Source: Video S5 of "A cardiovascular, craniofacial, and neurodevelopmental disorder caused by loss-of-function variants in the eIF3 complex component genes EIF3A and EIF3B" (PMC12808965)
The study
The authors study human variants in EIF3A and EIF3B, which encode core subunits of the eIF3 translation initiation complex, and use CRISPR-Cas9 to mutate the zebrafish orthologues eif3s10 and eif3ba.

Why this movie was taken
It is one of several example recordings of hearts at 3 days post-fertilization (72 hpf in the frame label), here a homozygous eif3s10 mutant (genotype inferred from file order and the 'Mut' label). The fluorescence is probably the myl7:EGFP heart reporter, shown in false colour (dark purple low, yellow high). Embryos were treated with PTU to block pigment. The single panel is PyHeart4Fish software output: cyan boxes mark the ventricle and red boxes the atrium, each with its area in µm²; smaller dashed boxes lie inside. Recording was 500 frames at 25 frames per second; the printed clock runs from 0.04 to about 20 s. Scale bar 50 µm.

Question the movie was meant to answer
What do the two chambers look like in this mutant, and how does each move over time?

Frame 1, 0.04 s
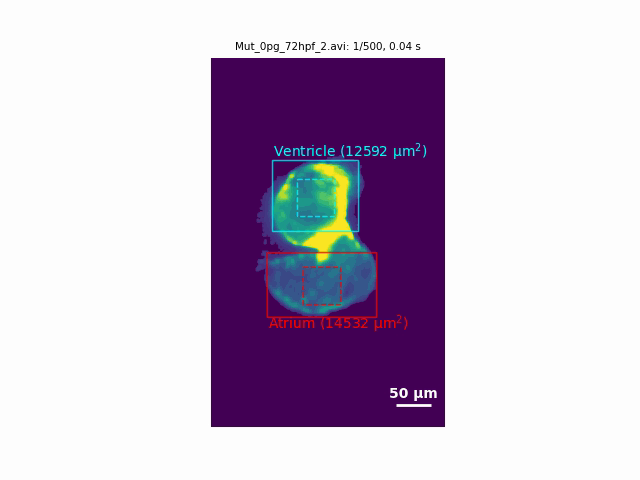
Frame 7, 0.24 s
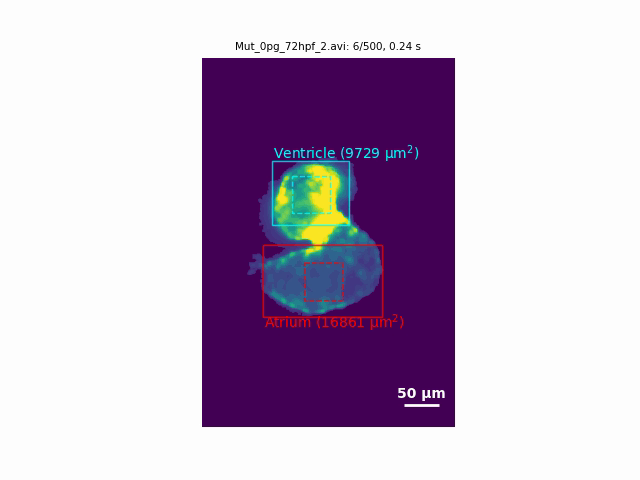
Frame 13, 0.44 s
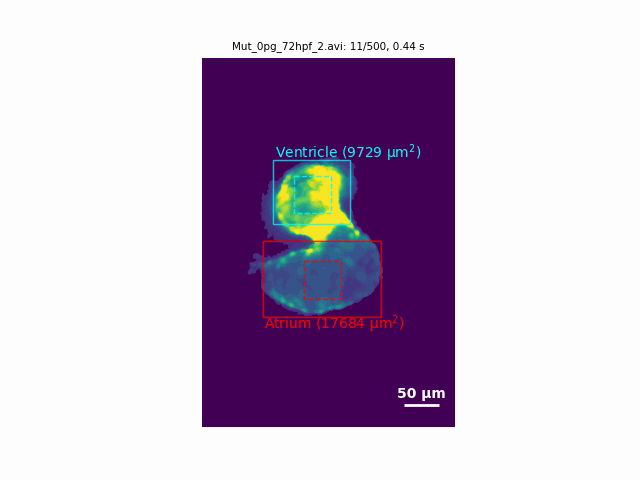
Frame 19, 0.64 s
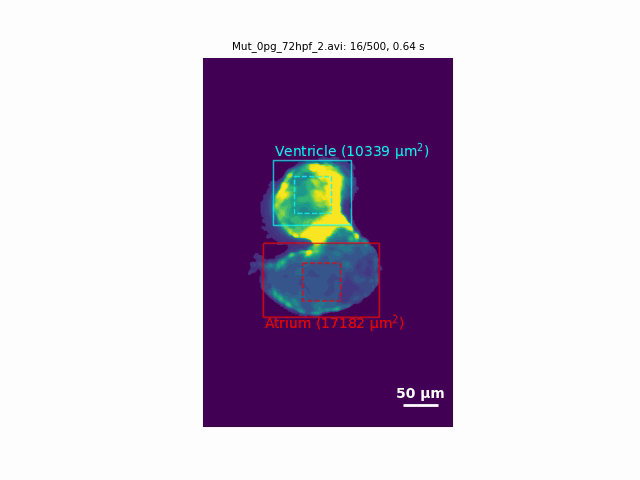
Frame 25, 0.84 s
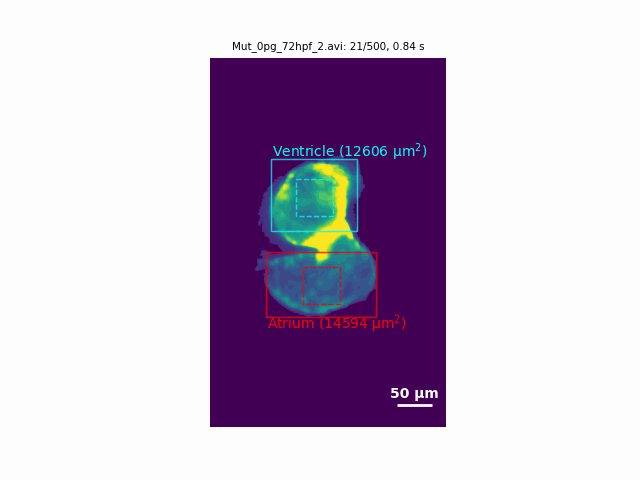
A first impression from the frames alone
The slow beat is stretched mainly in the quiescent interval, while the atrium-to-ventricle delay stays near normal. Seen in frames: 25 regular beats of about 0.8 s, with both chambers nearly still from about 0.44 to 0.68 s in the first beat, and ventricular shortening about 0.12 s after atrial folding. Earlier notes put the wild-type beat at about 0.42 s with almost no rest and a similar delay. Established: pacemaker cells at the inflow set the rate, and the canal sets the delay. Inference: pacemaker firing is slow and conduction is comparatively spared. Ventricular shortening also lasts longer (about 0.32 against 0.20–0.24 s), so part of the slowing may lie in cardiomyocyte calcium handling or the action potential.

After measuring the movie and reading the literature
Slow mutant heartbeat: longer rest and longer delay
In this one mutant zebrafish the heart beats about half as often as in a normal sibling; about two thirds of the extra time is rest before the atrium moves again, but in all 24 measured beats the step from atrium to ventricle was also slower than normal, so that step is not spared in this fish.

What would settle this was not available: voltage or calcium imaging, pacing, and a stated temperature and anaesthetic. Movement alone can show when chambers move, not why.

A fish heart beat has an active part, atrium then ventricle, and a rest until the inflow pacemaker fires again. The first reader proposed that this eif3s10 mutant is slow mainly because the rest is stretched, with a near-normal atrium-to-ventricle delay.

The slow regular beat is real: 0.796 s against 0.418 s in a wild-type sibling and 0.458 s in a second wild type, after removing repeated frames. The rest is real too: 0.43 s against 0.17 and 0.19 s, or 54% of the cycle against 41%, carrying 67-73% of the added time. In 23 of 23 pauses no atrial contraction was detected. One measurement weakens this: stillness of the whole heart, as a share of the cycle, overlaps wild type.

The delay is not near normal. It is 0.177 s, long in 24 of 24 beats, against 0.105 and 0.114 s, long in 0 of 90 wild-type beats. Both movie halves, all thresholds and optical flow agree. As a share of the cycle it is about unchanged, which fits general slowing. Ventricular shortening is also prolonged, as the reader said.

Other mutants share the long rest, 3 of 3, and neither wild type does. The delay does not generalise: mmc8 shows it in 22 of 22 beats, mmc11 in 16 of 16 by boxes but not by flow, and mmc9 in only 2 of 25 by boxes though flow says otherwise. I claim it only for this fish and, less strongly, mmc8.

My reading, about 55%: slow impulse initiation sets the rate, in a heart whose active steps are also slow. The site is inferred. Uniform slowing is the main rival. Temperature can double wild-type rates, though Figure 4C shows a genotype group effect.

The paper already reports slow rate, prolonged pauses and suspected conduction defects. Figure 4E seems to plot mmc11, not this heart; Figure S7 has no timing. The nearest outside case, the dlst mutant schneckentempo, has pacemaker bradycardia with spared conduction and contraction, tested by calcium imaging and pacing. What remains new is a small phase-by-phase breakdown in few fish.

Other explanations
1. Uniform slowing (metabolic depression or developmental delay), about 25%. For: delay keeps nearly the same share of the cycle (0.22 against 0.25), whole-heart quiet fractions overlap WT. Against: rest is 54% of the cycle against 41% in both WT; active part stretches 1.4-1.5 times while the period stretches 1.7-1.9 times.
2. Temperature or anaesthetic as main cause, about 10%. For: 22 to 28 °C alone takes 3-day WT from 136 to 276 bpm, and MS-222 weakens wall motion; the Methods state tricaine for stills and give no temperature or anaesthetic for heart videos in the passages read. Against: Fig 4C shows the low rate across eif3s10-/- embryos measured before genotyping.
3. Pacemaker slowing with spared conduction (the first reader), about 10%. Against: 24 of 24 beats delayed here. For: mmc9 has a WT-like delay by the box method (2 of 25 beats long), and a long mechanical delay need not be electrical.
4. Tracking or repeated-frame artefact: rejected for the main movie (boxes and flow agree, halves agree).

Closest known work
PMC12808965 (source, opened): slow rate, prolonged pauses and suspected conduction defects in these mutants; no phase timing.
PMC4335124 (opened) is the nearest outside result: the dlst mutant schneckentempo has slow, regular 1:1 beating at 72 hpf, traced to pacemaker cells by calcium imaging and pacing, with normal contractility. Same: regular 1:1 bradycardia after losing a housekeeping gene. Different: here the ventricle is weak and the mechanical delay longer, and nothing was paced. Left as new: only the split of the added time in an eif3s10 mutant, and the longer delay in a regular 1:1 heart.
PMC2291041 (opened): WT rate and wall velocity depend on temperature and MS-222; basis of rival 2.
PMC10126419 (opened): pyHeart4Fish, which offers arrhythmia and conduction scores.
PMC9642998 (Dnajb6, sick sinus) and PMC3597335 (Shox2/Islet1 bradycardia): abstracts only.

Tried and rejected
Two box readers failed on the cyan outline; a check returned nothing. Atrial box height is noisy because its label overlaps it, and the software's WT atrial box collapses at contraction onset, so atrial timing comes from pixel motion. Tissue-mask areas include a static halo. Flow jumps in mmc8 near 0.36 s and is weak in the mmc9 and mmc11 ventricles. Beat-by-beat slopes did not separate main from WT and share measurement error with the period. In mmc8 the ventricle partly refills before atrial contraction, so its 'rest' is not fully still. mmc9 counts are 27 atrial to 26 ventricular and mmc6 48 to 47, consistent with clip edges but not checked event by event. Searches for an eIF3 heart-rhythm precedent gave only the source paper.

